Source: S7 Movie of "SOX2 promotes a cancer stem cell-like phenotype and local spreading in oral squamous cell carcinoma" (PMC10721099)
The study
The authors measure cancer stem cell marker genes in patient tumour and margin tissue, then transiently knock down SOX2 with siRNA in two human tongue carcinoma cell lines, CAL27 and SCC15, and test migration, growth without attachment and response to cisplatin.

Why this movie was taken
It is the SCC15 control ("cntr", the paper's name for cells given a negative control siRNA) in the 3D tumour spheroid assay; a companion movie shows SCC15 cells given SOX2 siRNA. Cells were seeded at 15,000 per mL in ultra-low attachment plates, in sphere medium, at 37°C and 5% CO2. Single panel, greyscale transmitted-light view; no fluorescent marker is described. Leica THUNDER DMi8 microscope, 10x magnification, recorded for 6 days; 278 frames, so roughly half an hour apart if evenly spaced (interval not stated). No clock is printed. Scale bar 100 µm.

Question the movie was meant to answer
How do control SCC15 cells behave over several days when they cannot attach to the dish, as a baseline for comparison with SOX2-knockdown cells?

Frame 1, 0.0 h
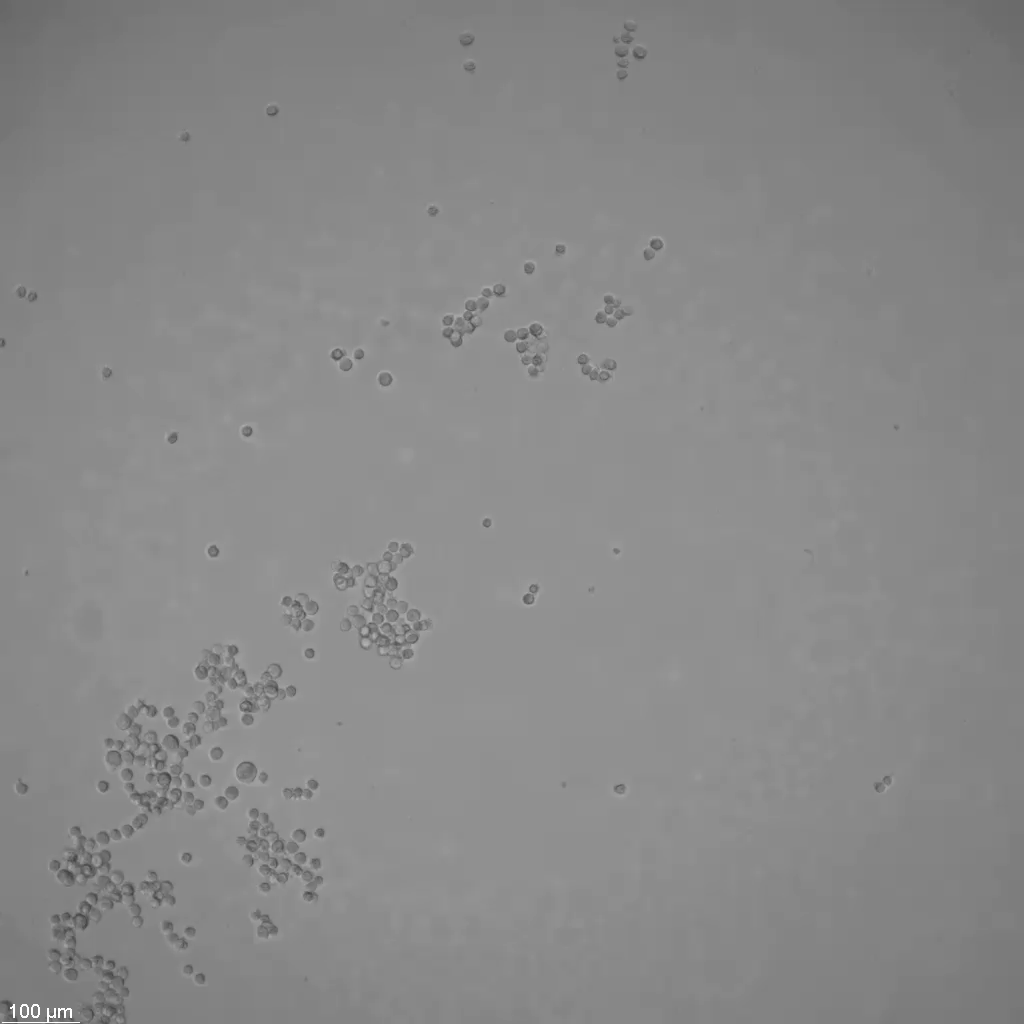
SCC15 cells come from a squamous carcinoma of the tongue, an epithelium whose cells normally depend on two kinds of adhesion: integrins gripping matrix, and cadherins and desmosomes gripping neighbours. The ultra-low attachment plate denies them the first. In other epithelial cells, loss of integrin signalling triggers anoikis, a form of apoptosis; carcinoma cells often resist it, partly through cell-cell contact, and cells with stem-like properties are thought to be best able to survive and proliferate as spheres. SOX2 is linked to that state, so these control-siRNA cells, with SOX2 not targeted, show what the line does before knockdown is considered.

At the start the cells are suspended and unspread: nearly all are round, roughly 13–16 µm across, with no lamellipodia. They lie as singles, pairs, short chains and loose, mostly flat rafts, densest on one side of the field, probably because they settled or drifted together. Each cell keeps its own outline and gaps remain within the rafts, so contacts have not yet pulled them into compact tissue; these are aggregates, not spheroids. A few cells are much larger, perhaps polyploid or swollen, and some have ragged edges suggesting blebbing, though viability cannot be judged without a marker. Any later growth must be separated from merging of these existing groups.

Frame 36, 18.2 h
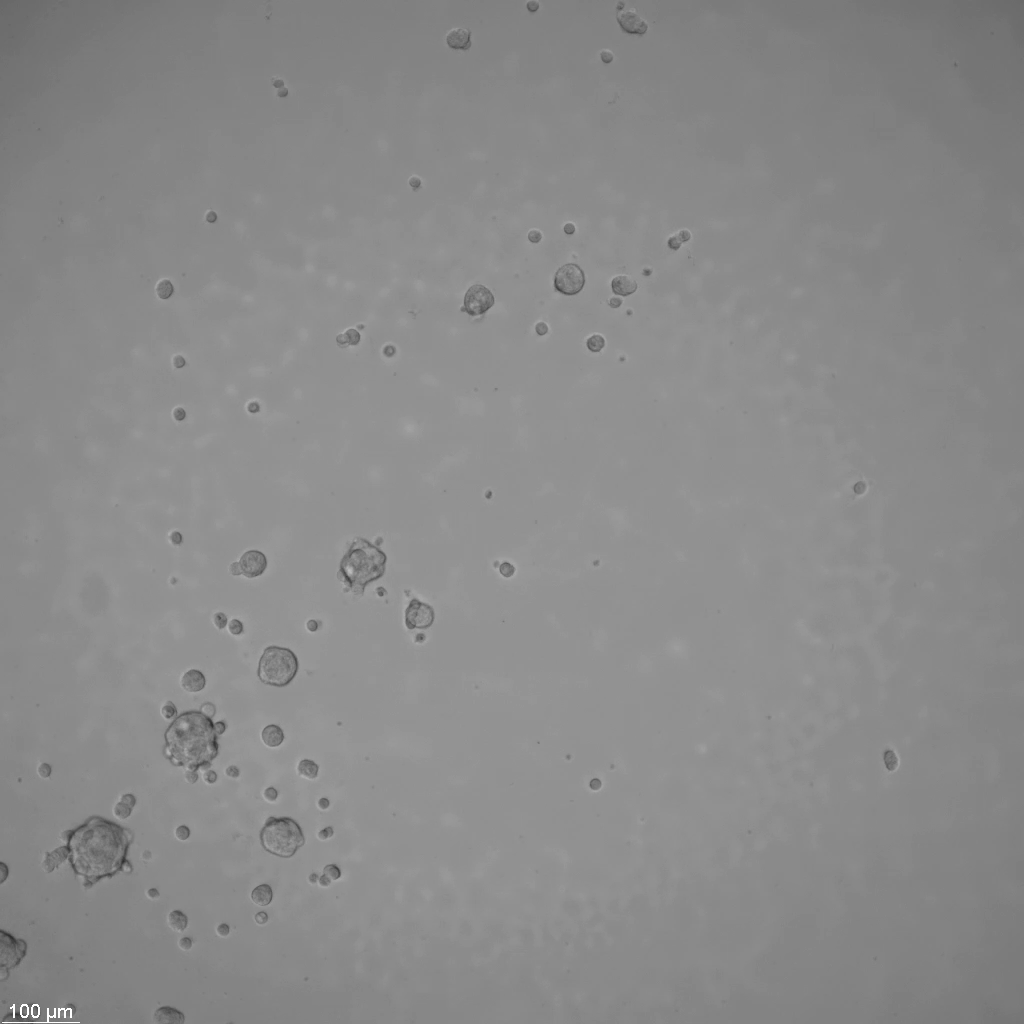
SCC15 cells have replaced the lost grip on a substrate with a grip on each other: the loose rafts have become compact, rounded spheroids, the largest about 80 µm across. The rafts first contracted and broke into separate clumps by about 6 h, as outlines between neighbours blurred. Rounding was well under way by 9 h. Two adjacent clumps then touched, formed a two-lobed body at 12 h and were nearly round by 15 h, much as liquid drops fuse. After that, change was mostly smoothing.

In other epithelial aggregates, E-cadherin contacts and cortical actomyosin tension drive such compaction, probably here too. The clusters cover less area than the rafts did, so these spheroids arose by gathering and merging of existing cells; proliferation is not shown, though hidden divisions are possible.

Some round cells still cling to the spheroid surfaces, either not yet integrated or less cohesive, perhaps dying. Many isolated cells remain single, consistent with little directed movement without a substrate.

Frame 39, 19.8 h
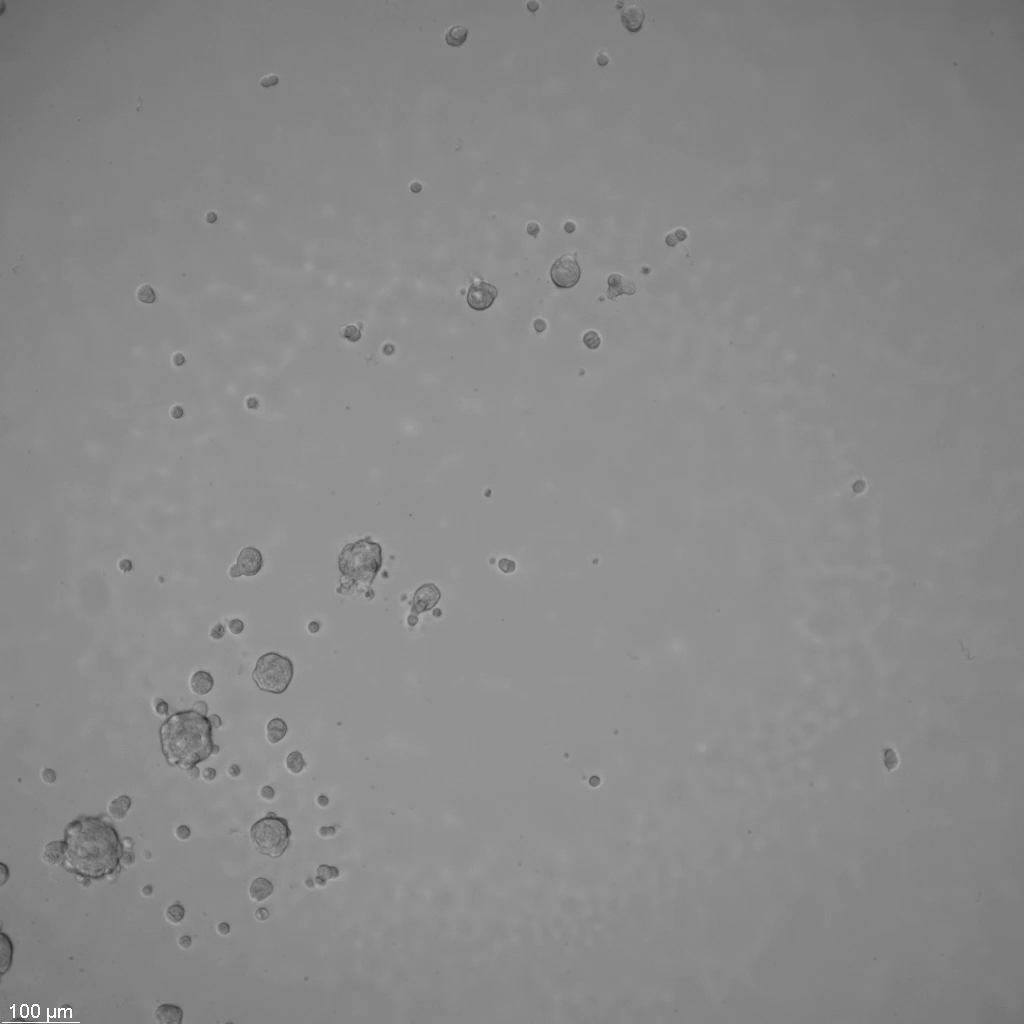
SCC15 spheroids are still remodelling after compaction. The largest changed from a many-cornered body to a smoother, rounder one by 19.2 h without growing, as expected if cohesion and cortical tension keep minimising the exposed surface, probably with outer cells flattening over their neighbours. Its irregular side clump also rounded up but stayed a separate lobe, so adhesion does not immediately lead to fusion. Cells of a nearby pair drew into one oval body.

Other surfaces remain unsettled: the small cluster beside the angular spheroid went from round to elongated, with small bodies clustered at one end, either loosely held cells or apoptotic fragments. One isolated round body showed a curved internal boundary from 19.2 h; this could be division or an existing doublet turning into view. One single cell shifted about 50 µm within half an hour while staying round, more like passive drift than crawling. There is still no clear evidence of proliferation.

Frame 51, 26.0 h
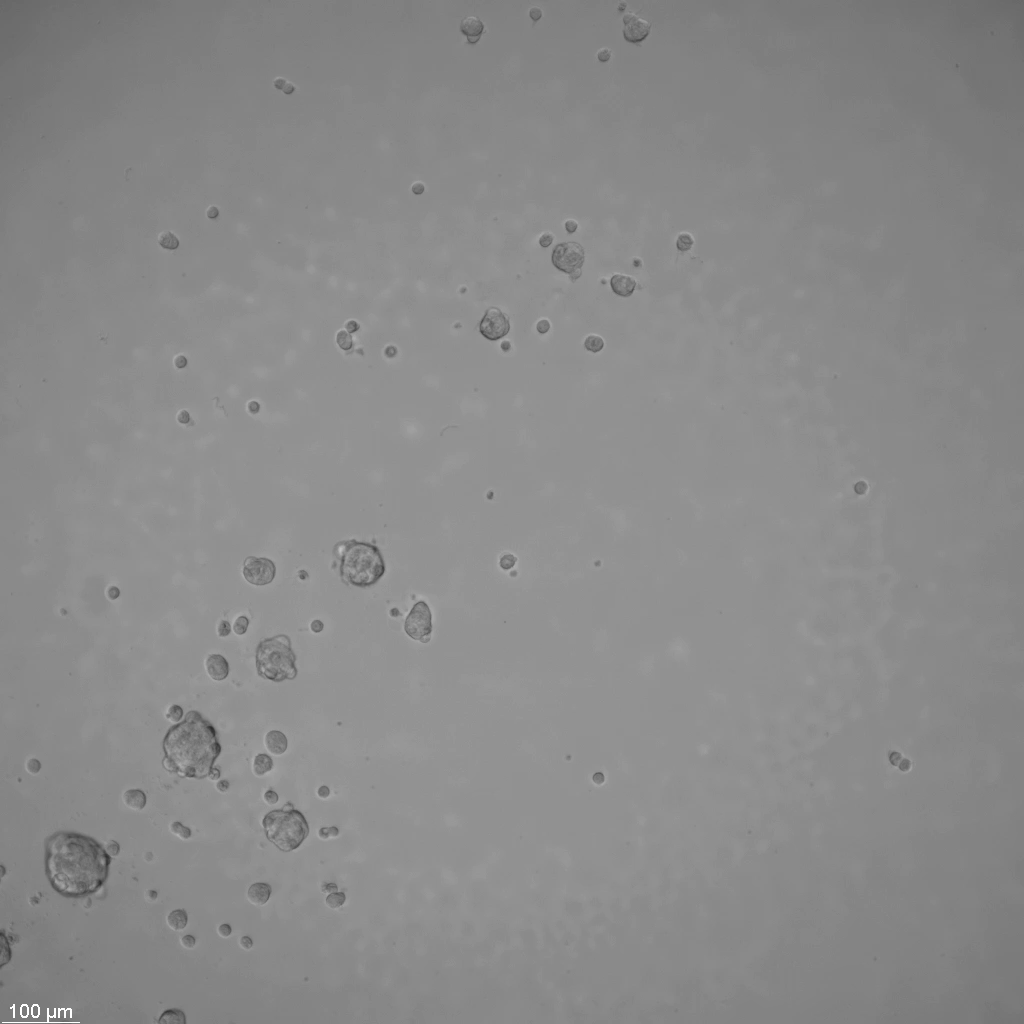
SCC15 spheroids are still fusing and remodelling. The largest absorbed its side clump: the lobe persisted at 20.8 h, blended into the main body around 21.8 h and was gone by 22.9 h. The resulting spheroid is smoother and about 85 µm across, so much of this enlargement reflects merging. My earlier point that adhesion need not bring immediate fusion holds, but the delay was only a few hours.

Rounding is not one-way. The neighbouring large spheroid keeps bulging surface cells, and the smooth mid-sized one above it became knobbly from about 22.9 h. Its outer cells may be rounding for mitosis, pulling less tightly on neighbours, or blebbing; without markers these cannot be told apart.

One isolated cell stayed a single round body until 19.8 h, then became a clear doublet at 20.8–21.3 h with no partner nearby, so it probably divided near 20.5 h. It looked single again in several later views and two-lobed at 26.0 h, as a doublet would while turning, so an existing doublet seen end-on earlier cannot be fully excluded. Most other singles persist without spreading, though survival itself cannot be judged.

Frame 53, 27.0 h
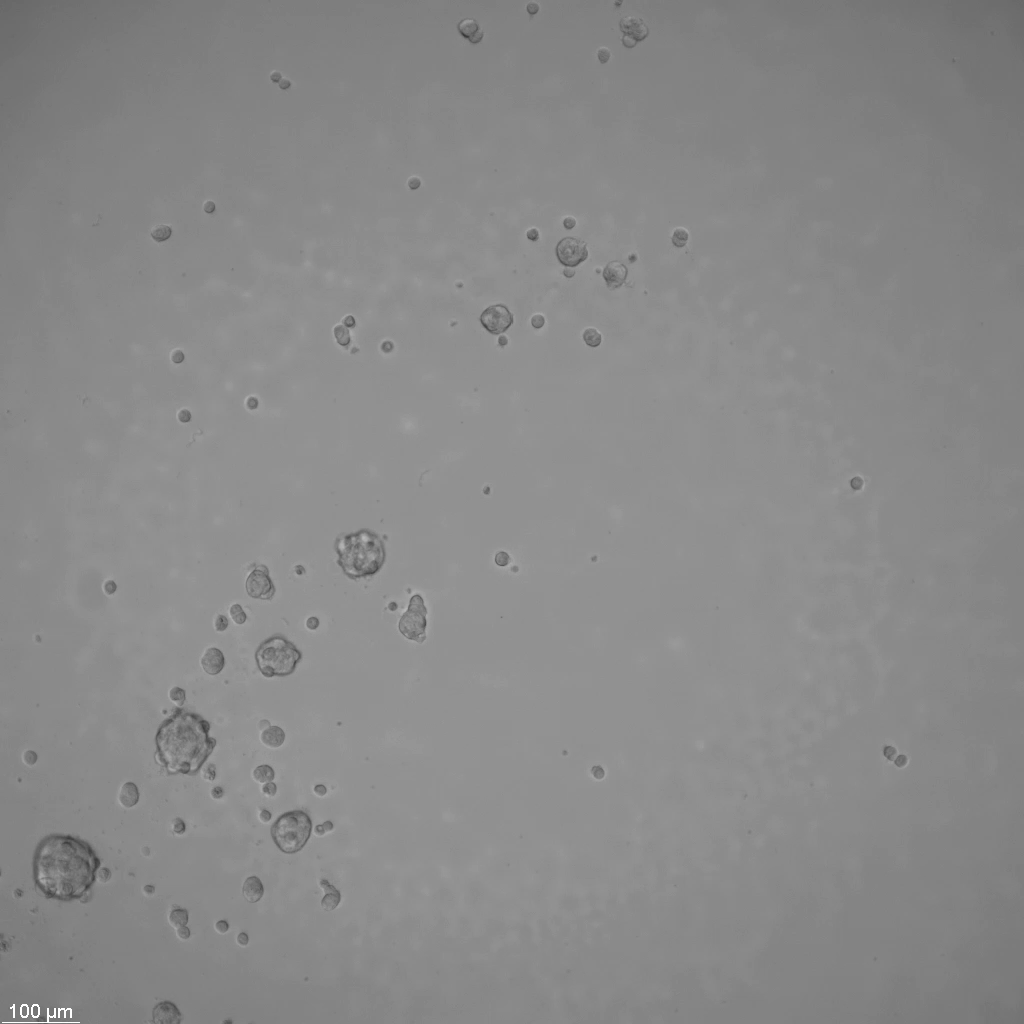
SCC15 spheroids continue to switch between bulging and compact states, showing that rounding is reversible on a scale of about half an hour. The mid-sized spheroid nearest the largest one kept its surface bulges at 26.5 h, then became a smooth oval by 27.0 h with a slightly smaller outline. Its outer cells probably re-flattened as cortical tension and cell-cell adhesion pulled them in, although rotation may hide some bulges. The spheroid that turned knobbly earlier still has blunt lobes at its corners, so re-flattening is local to one spheroid rather than shared.

Other clusters moved away from a sphere: the pear-shaped one developed a narrow neck, and the uppermost large spheroid became lumpier, so cell rearrangement or blebbing continues. The largest spheroid stayed about 85 µm across.

Two neighbouring pairs of bodies came into contact, keeping aggregation going. The isolated doublet looked like a single body at 26.5 h and showed a curved internal boundary at 27.0 h, so its two cells stay together and simply turn; a doublet at one moment is weak evidence of division unless the earlier frames show a single cell.

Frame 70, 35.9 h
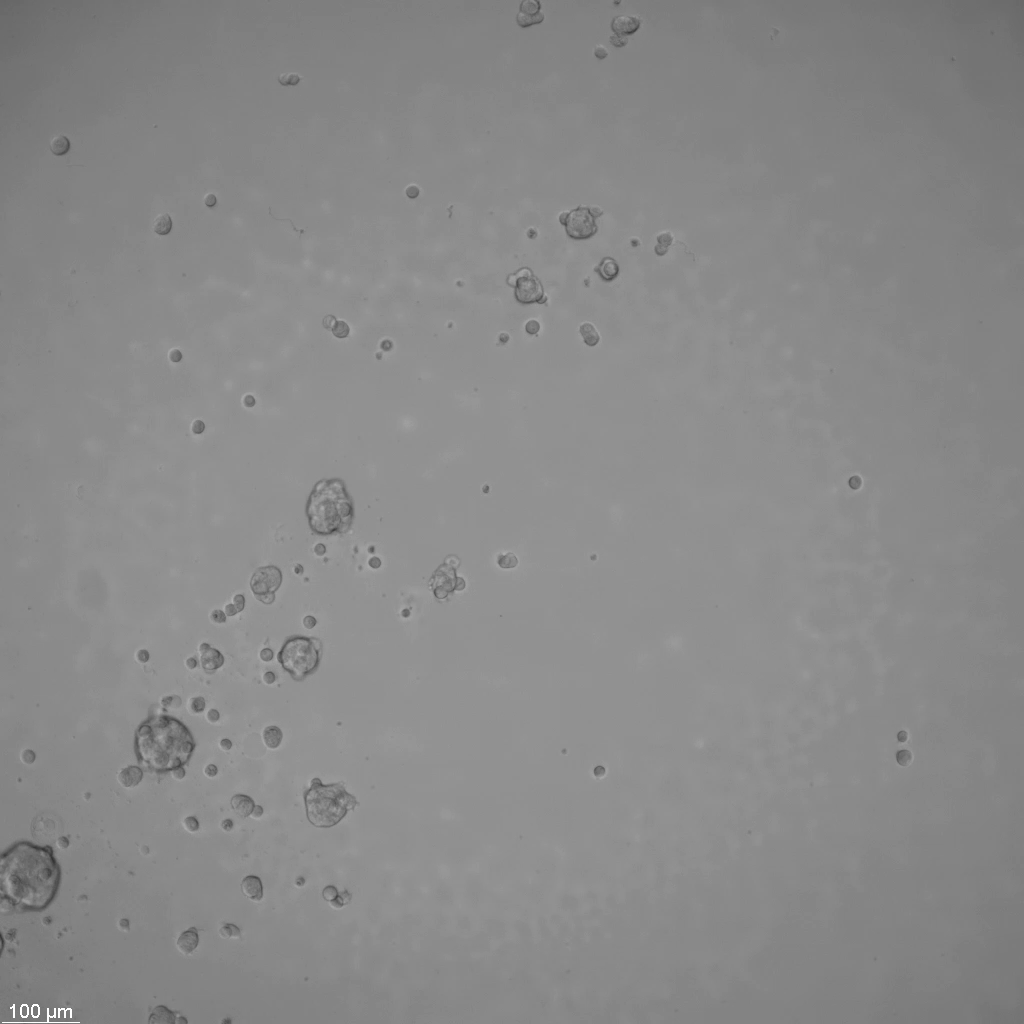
SCC15 spheroids now appear to lose cells from their surfaces as well as take them in. The second largest kept budding round cells until about 33 h, then became smooth and about 75 µm across, while several new single cells lay around it. Free round cells also appeared beside the mid-sized spheroid and the uppermost large one. The core probably stays tightly joined while weakly adherent or dying outer cells are extruded, although some of the free cells could have drifted in. This revises my earlier reading: bulges can disappear by shedding as well as by re-flattening, so smoothing does not rule out lost cohesion or death.

The pear-shaped cluster alternates rather than steadily loosening: it carried separate bodies at 31.7 h, was drawn into a smooth teardrop by 35.4 h and showed rounded lobes again at 35.9 h. A pale, thin-walled sphere appeared beside the largest spheroid, probably a swollen, lysing cell or large bleb, which does not prove death without a viability marker.

The fully visible large spheroids show no clear net growth over these nine hours; the largest has drifted partly out of view. Any division may be offset by cell loss.

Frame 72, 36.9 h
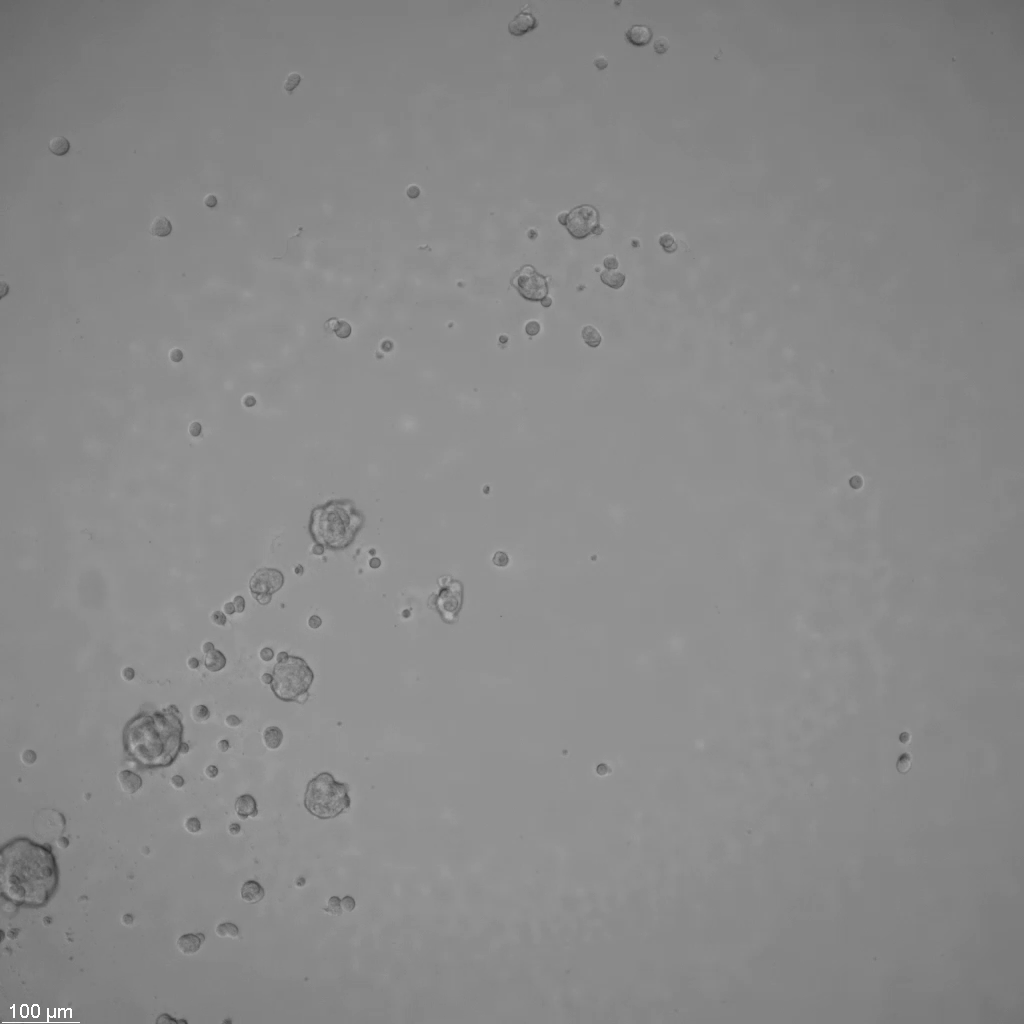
SCC15 spheroids are recapturing loose cells, and passive drift seems to bring them together. The mid-sized spheroid nearest the second largest shifted about 30 µm onto a free cell that hardly moved, and the uppermost large spheroid likewise came down against a single cell below it. These contacts could lead to integration, but so far the cells only sit on the surface. The reverse also occurred: the second largest moved away from a round cell at its edge, so some free cells may be ones left behind rather than actively extruded.

The pear-shaped cluster is an elongated core with several round bodies on its surface at both 36.4 and 36.9 h, so it has loosened at the edge without falling apart. The angular spheroid lost its frayed edge, while the second largest bulged again by 36.9 h. Changing actomyosin tension and adhesion probably drive this, though rotation contributes. The pale sphere persists, consistent with a swollen or lysed cell. There is no clear net growth.

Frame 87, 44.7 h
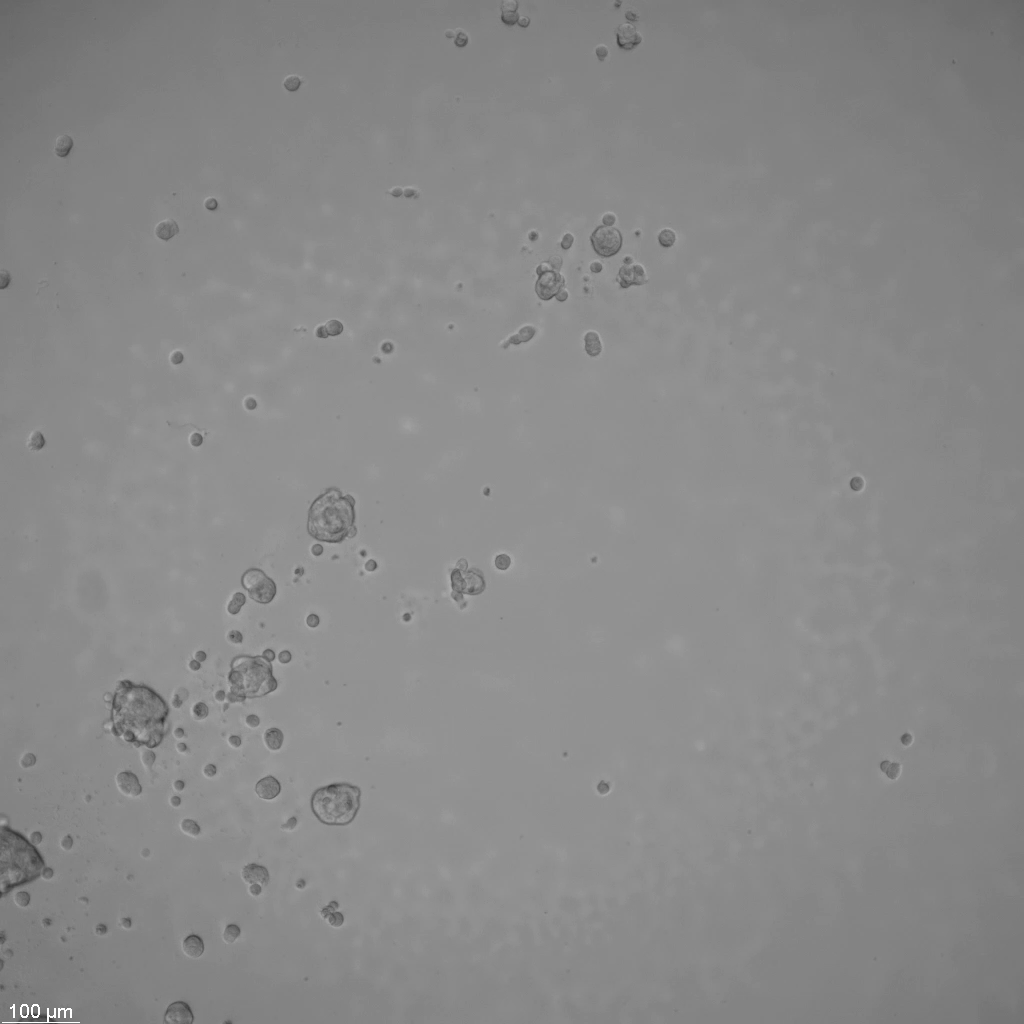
An isolated SCC15 cell divides without any attachment to the dish. It stayed a single round body until 42.6 h, became two-lobed at 43.7 h with no neighbour close enough to join it, and by 44.7 h was two smaller cells side by side. Both are irregular and seem to bleb, as daughter cells often do at the end of cytokinesis. Loss of substrate grip has therefore not stopped the cycle in every cell.

Spheroids are still gaining material by merging and losing it from their surfaces. The mid-sized spheroid nearest the second largest drew closer to a small neighbouring cluster that had turned ragged around 39.5–40.5 h. They were joined by 43.7 h, and by 44.7 h the cluster appears as lobes on its side, so adhesion still works in loosened cells, although some may be dying.

The angular spheroid became smoother but put out small projections. A body attached to its edge at 43.7 h lay apart by 44.7 h, direct support for shedding. The second largest kept re-forming a fringe of round bodies, and the pear-shaped cluster rounded near 40.5 h, then frayed again, so neither state is stable.

The pale sphere was gone by 38.5 h, fitting rupture of a fragile swollen cell or bleb, though drift is possible.

